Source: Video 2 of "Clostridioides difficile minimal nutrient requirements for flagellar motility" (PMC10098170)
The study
The authors suspend the anaerobic gut bacterium Clostridioides difficile (strain 630 Δerm, which has flagella) in media with different amino acids and carbohydrates, film the cells, and measure swimming speed with tracking software (YSMR) to test which nutrients matter for motility.

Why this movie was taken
It is the control of a set of three. The other two show seven amino acids without glucose, and glucose without amino acids. The text says only "the control": probably 10% BHIS (rich broth) in PBS, but possibly seven amino acids plus glucose; this is unsure. Cells were washed in PBS and resuspended with 3.6% polyvinylpyrrolidone, which raises viscoelasticity, then sealed under a cover slip. Filming began 15 min after sealing, with a 10× objective, at 30 frames per second for 3 min; this file (289 frames) seems to be a shorter excerpt, and its playback rate is not stated. Single panel, greyscale, no fluorescent marker described; no clock or scale bar seen.

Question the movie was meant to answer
Do the bacteria swim in this medium, and if so, how many of them, how fast and along what kind of paths?

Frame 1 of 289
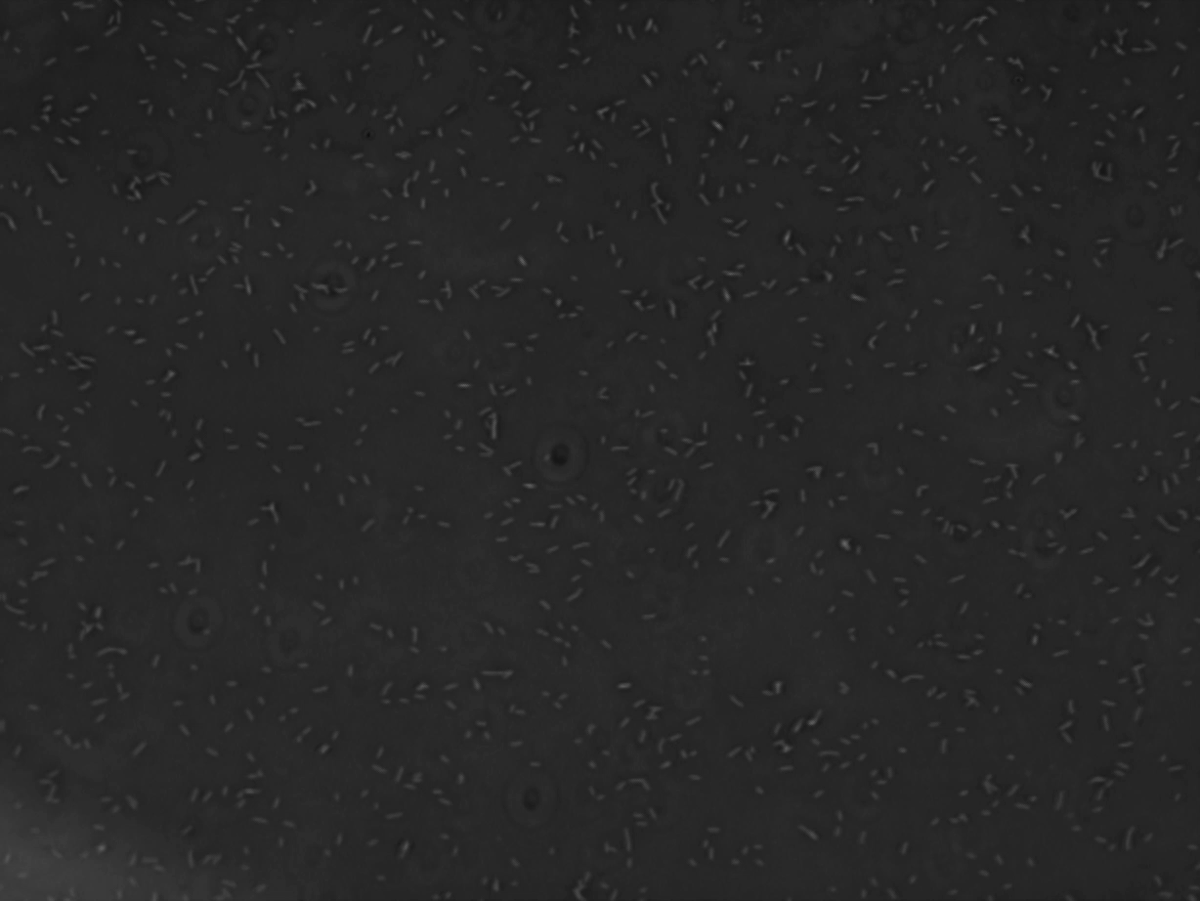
The system is a population of *Clostridioides difficile*, rod-shaped anaerobes that swim by rotating flagella spread over the cell body. In bacteria generally, ions flowing inward across the membrane drive each flagellar motor, so swimming lasts only while metabolism maintains that gradient. *C. difficile* cannot respire oxygen. It ferments sugars and pairs amino acids in Stickland reactions, in which one is oxidised and another reduced, and its Rnf complex couples part of this electron flow to ion pumping. Washing removes the growth medium, so motility should depend on what the new medium supplies plus any internal reserves. This control shows what the cells do when supplied, while the polymer gives the flagella a more viscoelastic fluid to push against.

Hundreds of rods now lie dispersed at every orientation, with no common alignment that would suggest flow or collective swimming. Most are single short cells; some are longer or joined at an angle, probably sister cells that have not separated after division, and a few sit in small clumps, which may hinder swimming. Most are in similar focus, so they probably occupy a thin layer, perhaps near the glass. The flagella are too thin to see here, and one frame cannot separate swimmers from drifting or attached cells; displacement in later frames must do that.

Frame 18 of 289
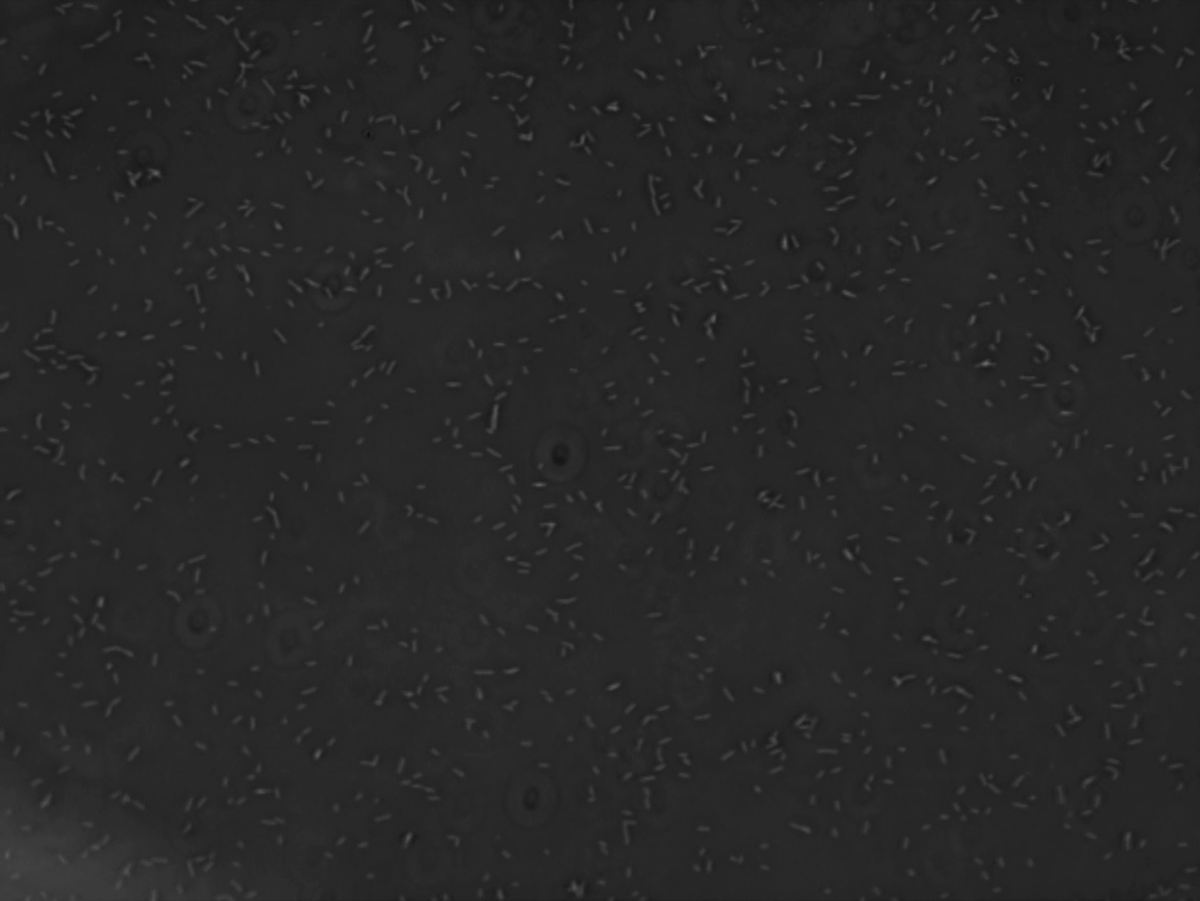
Most of the *C. difficile* cells are swimming, so their flagellar motors are powered at this point, after washing and sealing. About four in five of the cells that can be followed leave their places, the typical one gaining roughly three quarters of a body length, nearly along its own long axis, as expected if rotating flagella push the body lengthwise. Neighbours head in opposite directions, and the sideways drift shared by the cells is only a few percent of the swimming speed, so bulk flow does not explain the motion. The interval is about half a second if the file kept the recording rate; random thermal motion in this thickened fluid should not carry a rod that far so fast.

The remaining cells turn or drift almost in place and may be weakly powered or held at the glass. About half of the large clumps are no longer recognisable where they stood, so many are probably swimmers that happened to overlap. In earlier work from the same strain, cells in this polymer without nutrients did not move (PMC8333305), so the medium probably supplies the energy, though the motion cannot show which nutrient.

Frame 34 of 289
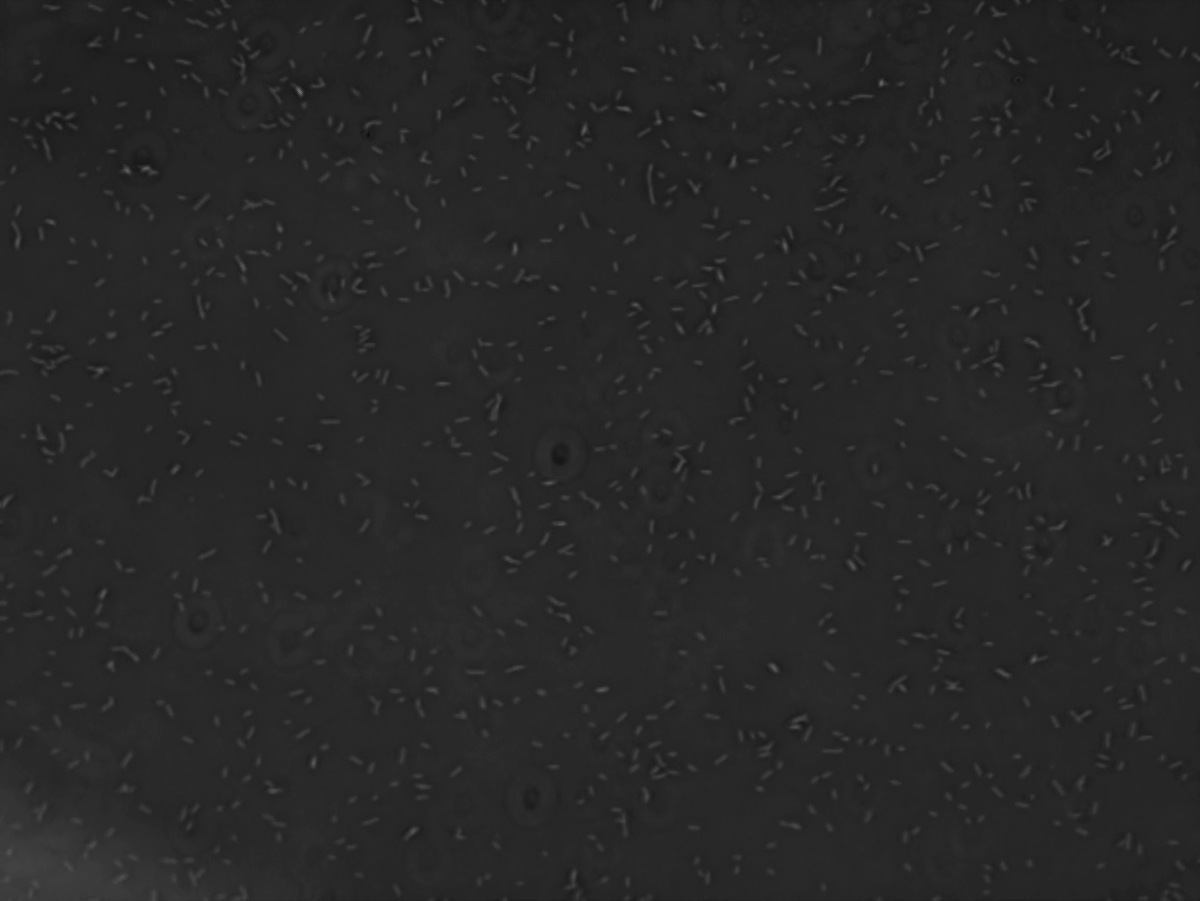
The swimming population keeps its motors energised through this interval. About four in five *C. difficile* rods that can be followed again travel, typically most of a body length, on mixed headings and without collective slowing, so any shortage of fuel is not yet visible. So brief a stretch is a weak test of how long the supply lasts.

The shapes that look like joined cells mostly come from traffic. Two rods that were separate at the start meet end to end and form a sharp V, which a third rod then touches. In a nearby pile, overlapping rods rearrange as each moves along its own axis. A bent outline is therefore not enough to identify daughter cells still linked at a division site; swimmers passing at slightly different depths, or touching briefly, give the same picture. Counting outlines would merge such cells, so the tally of energised cells must rest on paths rather than shapes. A minority of short rods do turn or jitter without travelling, and their motors may be active but ineffective.

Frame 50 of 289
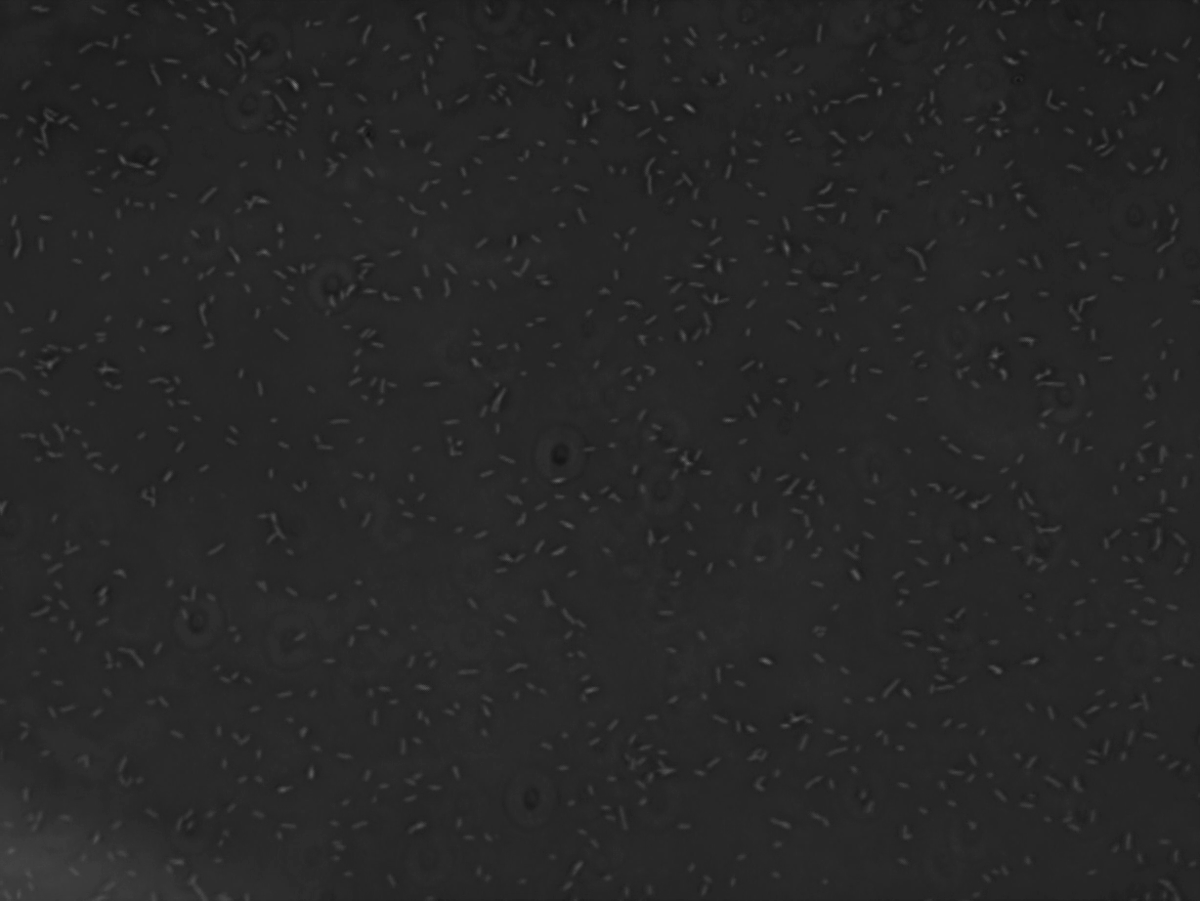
Flagellar thrust is still carrying single *C. difficile* rods independently. They advance along their own long axes, neighbours often in opposite directions, as expected if flagella gathered behind the body push it lengthwise; flow would instead carry them together. The typical rod gains about three quarters of a body length over the interval, which at the recording rate is roughly 4 µm in half a second if cells have the published length of about 4–6 µm (PMC8333305). Speeds are fairly uniform: half of the moving cells fall within about 15% of the middle value. At this rate the displacement should exceed diffusion in the polymer solution.

Several multicell shapes change because their members swim on. A pile of overlapping rods comes apart into a long curved rod and a short one, while the V that two rods had formed closes into a star as other rods cross it. Passing contact explains both; a lasting joint is not needed. About four in five cells keep moving, so nothing yet suggests that the energy supply is failing.

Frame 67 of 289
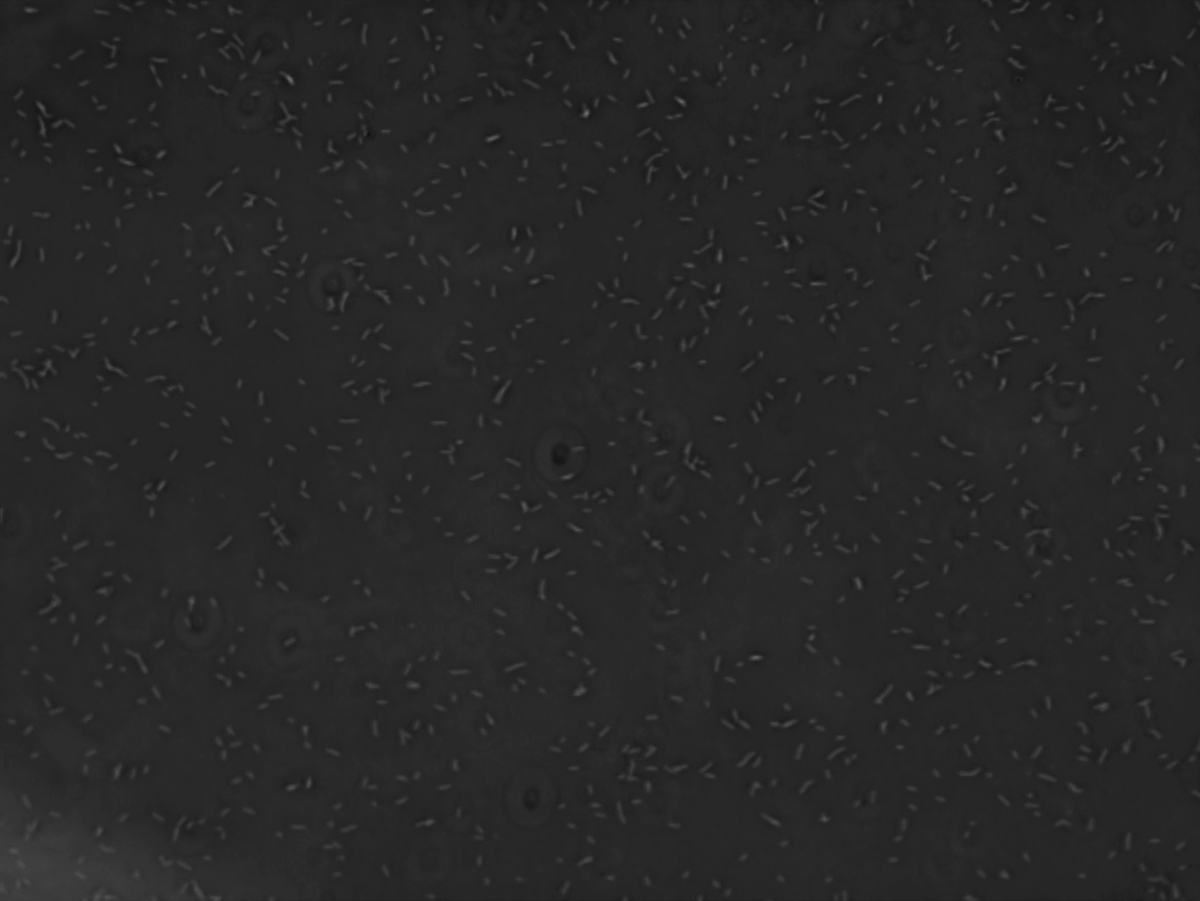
Followed step by step, the *C. difficile* rods make steady headway, which suggests that their motors rotate without long pauses. One conspicuous long rod advances lengthwise by about a third of its body length without backing up. It covers nearly the same distance as an ordinary cell in this interval, but because its outline is about three times as long, it appears to creep. Steady lengthwise progress favours propulsion over random jiggling.

In many flagellated bacteria the motors change rotation sense, causing turns or reversals. *C. difficile* in this concentration of polymer is known to make long runs that alternate back and forth, many lasting 10 s or more (PMC8333305), so a window of half a second should contain few reversals, and none is clear here.

The star formed by crossing rods opens into a U and then narrows again, while two rods beside it converge toward a V. Each change follows from rods sliding past one another along their own headings, although brief sticking between cells cannot be excluded. Motility otherwise continues without obvious loss.

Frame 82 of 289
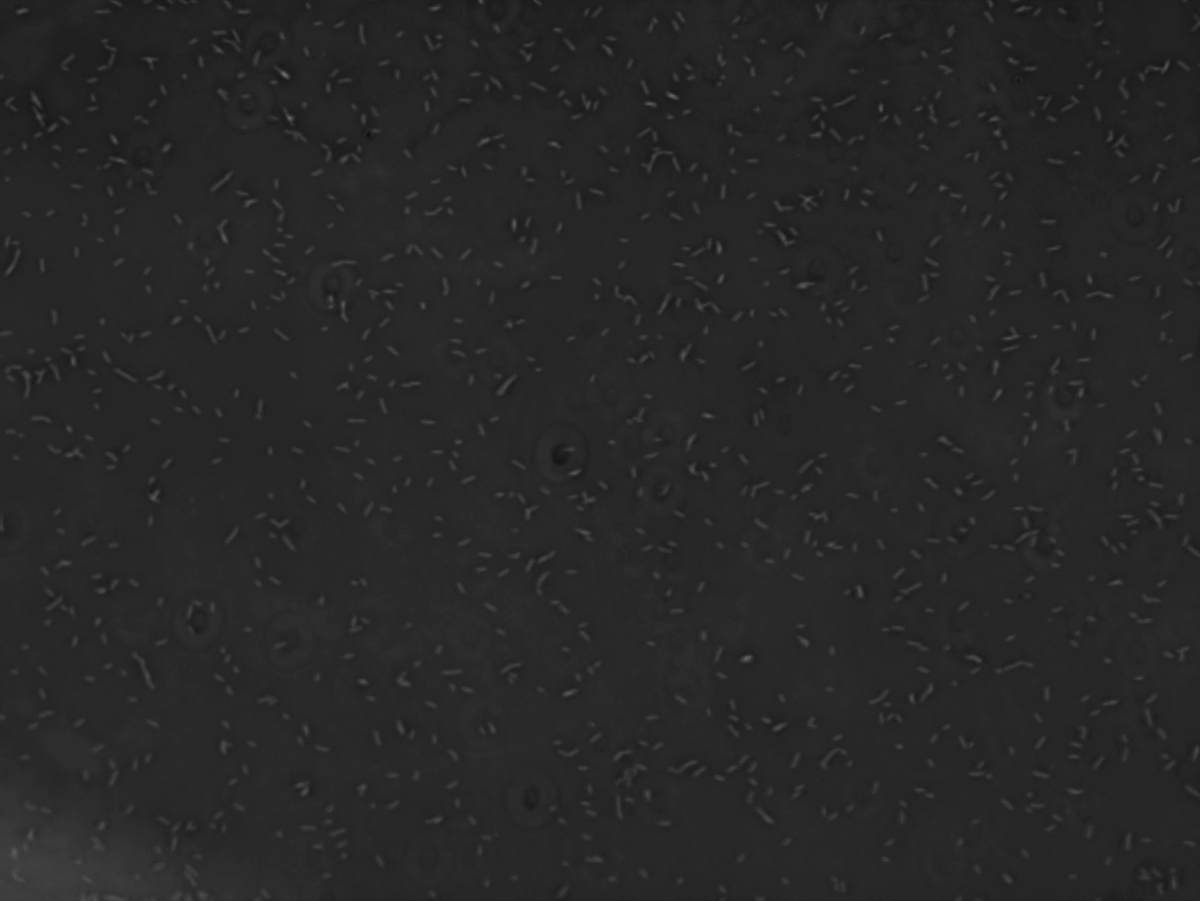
Propulsion continues at similar speeds across much of this *C. difficile* population. The longest rods move nearly as fast as the ordinary ones, lagging by only about 15% in this interval, although they gain a much smaller part of their own length. That fits the expectation that a longer peritrichous body meets more drag but also carries more flagella, so extra thrust roughly pays for the extra drag. The long conspicuous rod gains a little over a quarter of its length, nearly along its axis and without backing up.

A real split in behaviour lies elsewhere: about one cell in five hardly travels, and many of these are short single rods that turn or drift in place. A weak ion gradient, few working flagella or contact with the glass could each cause that.

The multicell groups are not traps. From one crossing group a rod draws clear lengthwise, leaving the others at the crossing, as expected of a swimmer passing through rather than a cell pushed out of a clump. No collective slowing is evident.

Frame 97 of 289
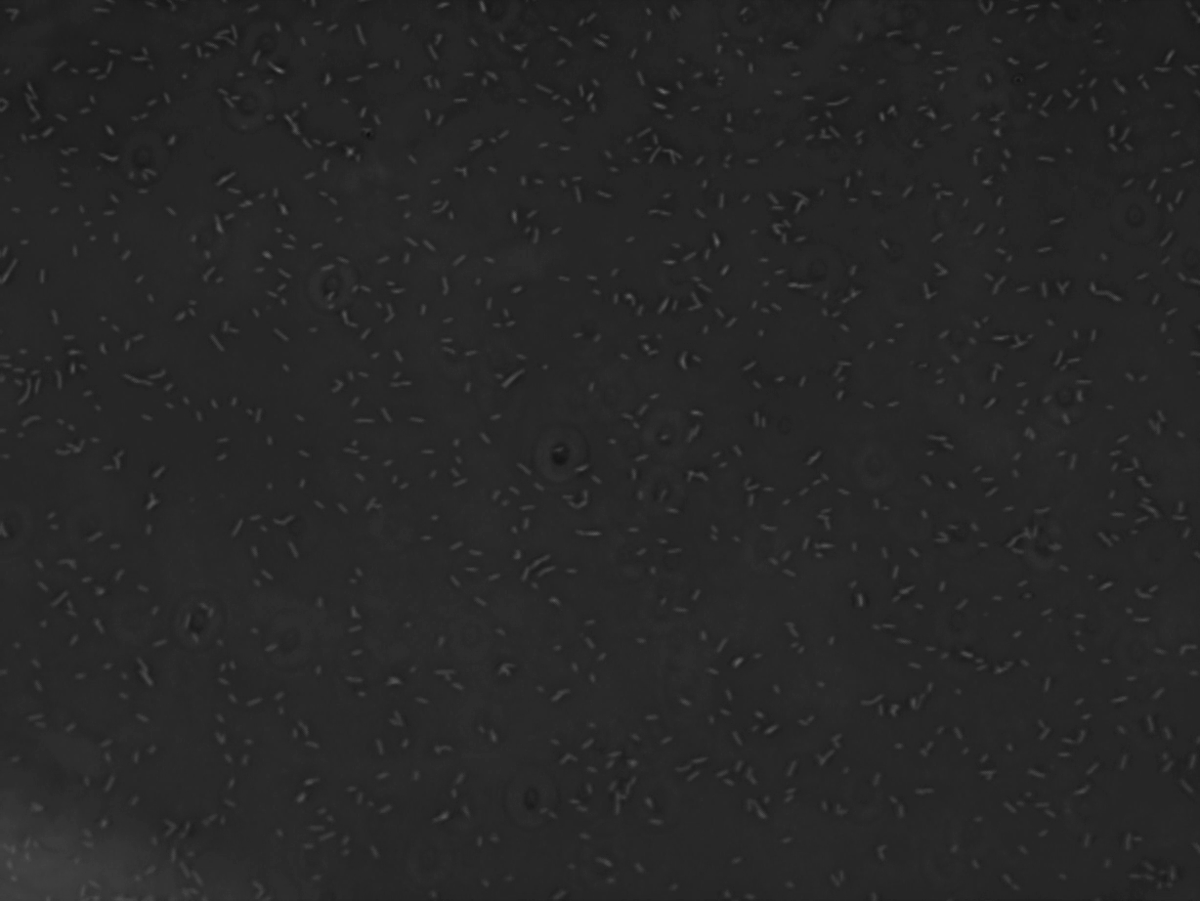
The *C. difficile* swimmers keep their motors energised, and their movement both undoes and creates apparent multicell groups. Two rods that had met end to end as an angled chain separate within the interval, each moving off along its own axis, and a single thick outline stretches into two short rods end to end as its overlapping members part. They were therefore touching only briefly, or passing at slightly different depths. Approaching rods meanwhile make new outlines that could be mistaken for undivided sisters.

More than half of the large clumps present at the start are no longer found at their places after this half second or so, which favours chance encounters in a crowded layer over incomplete separation or adhesion. For tracking, such contacts could merge or swap paths, and a swap at a crossing would look like a reversal.

The long conspicuous rod advances almost a third of its length, in absolute terms at least as fast as the typical cell, and about four in five cells keep travelling. No collective slowing is evident.

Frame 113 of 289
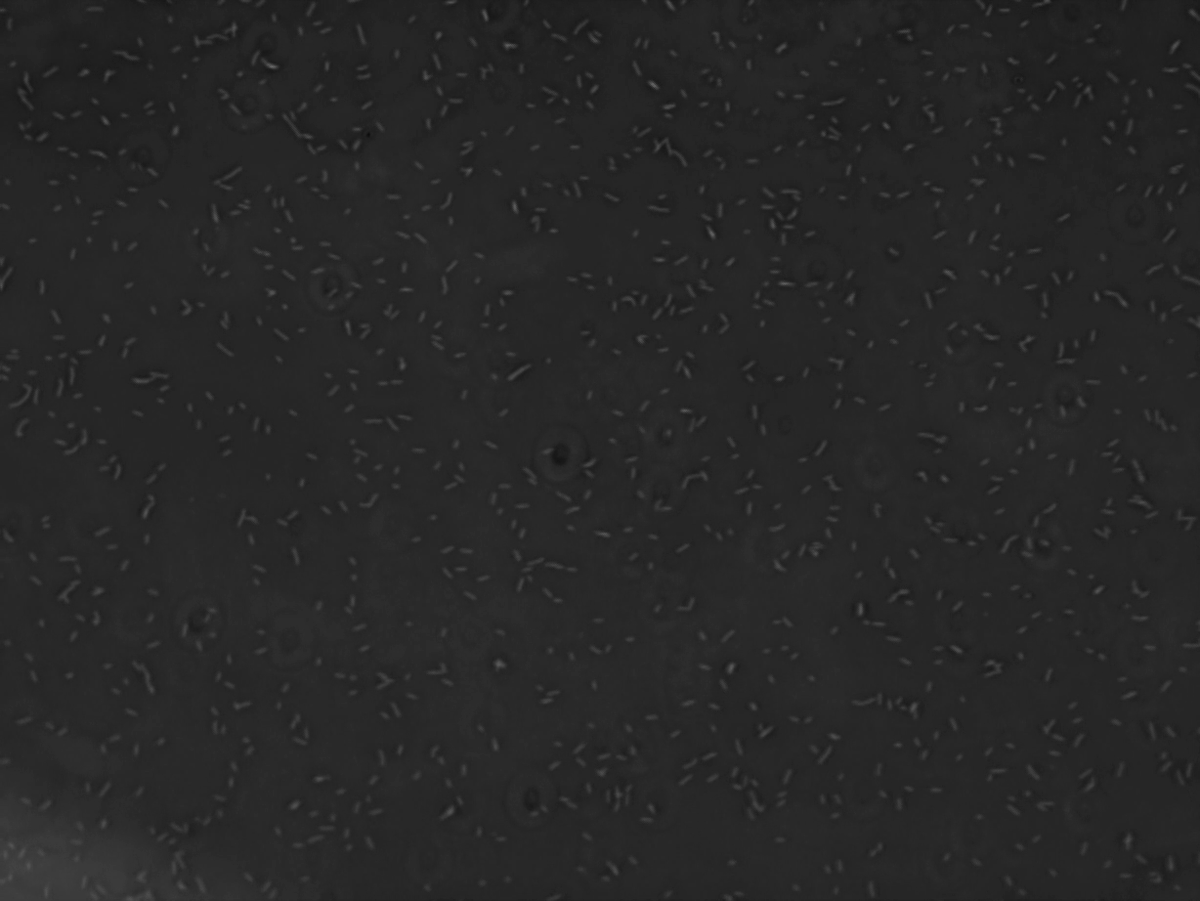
The *C. difficile* rods continue to swim independently, about four in five of them still travelling on mixed headings with no collective slowing, so the control cells still appear energised. The long conspicuous rod advances somewhat over a quarter of its length along its own axis, close to the distance covered by an ordinary short cell, so its motors are not obviously weaker.

Contacts between cells remain changeable because cells keep arriving and leaving. One short swimmer comes to abut a long rod and makes a T, and two short rods close in on a bright upright rod that is itself moving lengthwise. Two rods that had met now stand apart. These shapes form and dissolve at swimming pace, and separate cells can be seen before or after the contact. Unequal flagellar thrust acting across a flexible joint is therefore not needed to explain them, though a brief push or drag between touching bodies is likely. A few long curved rods keep their form while moving, and those are better candidates for cells that have not separated after division.

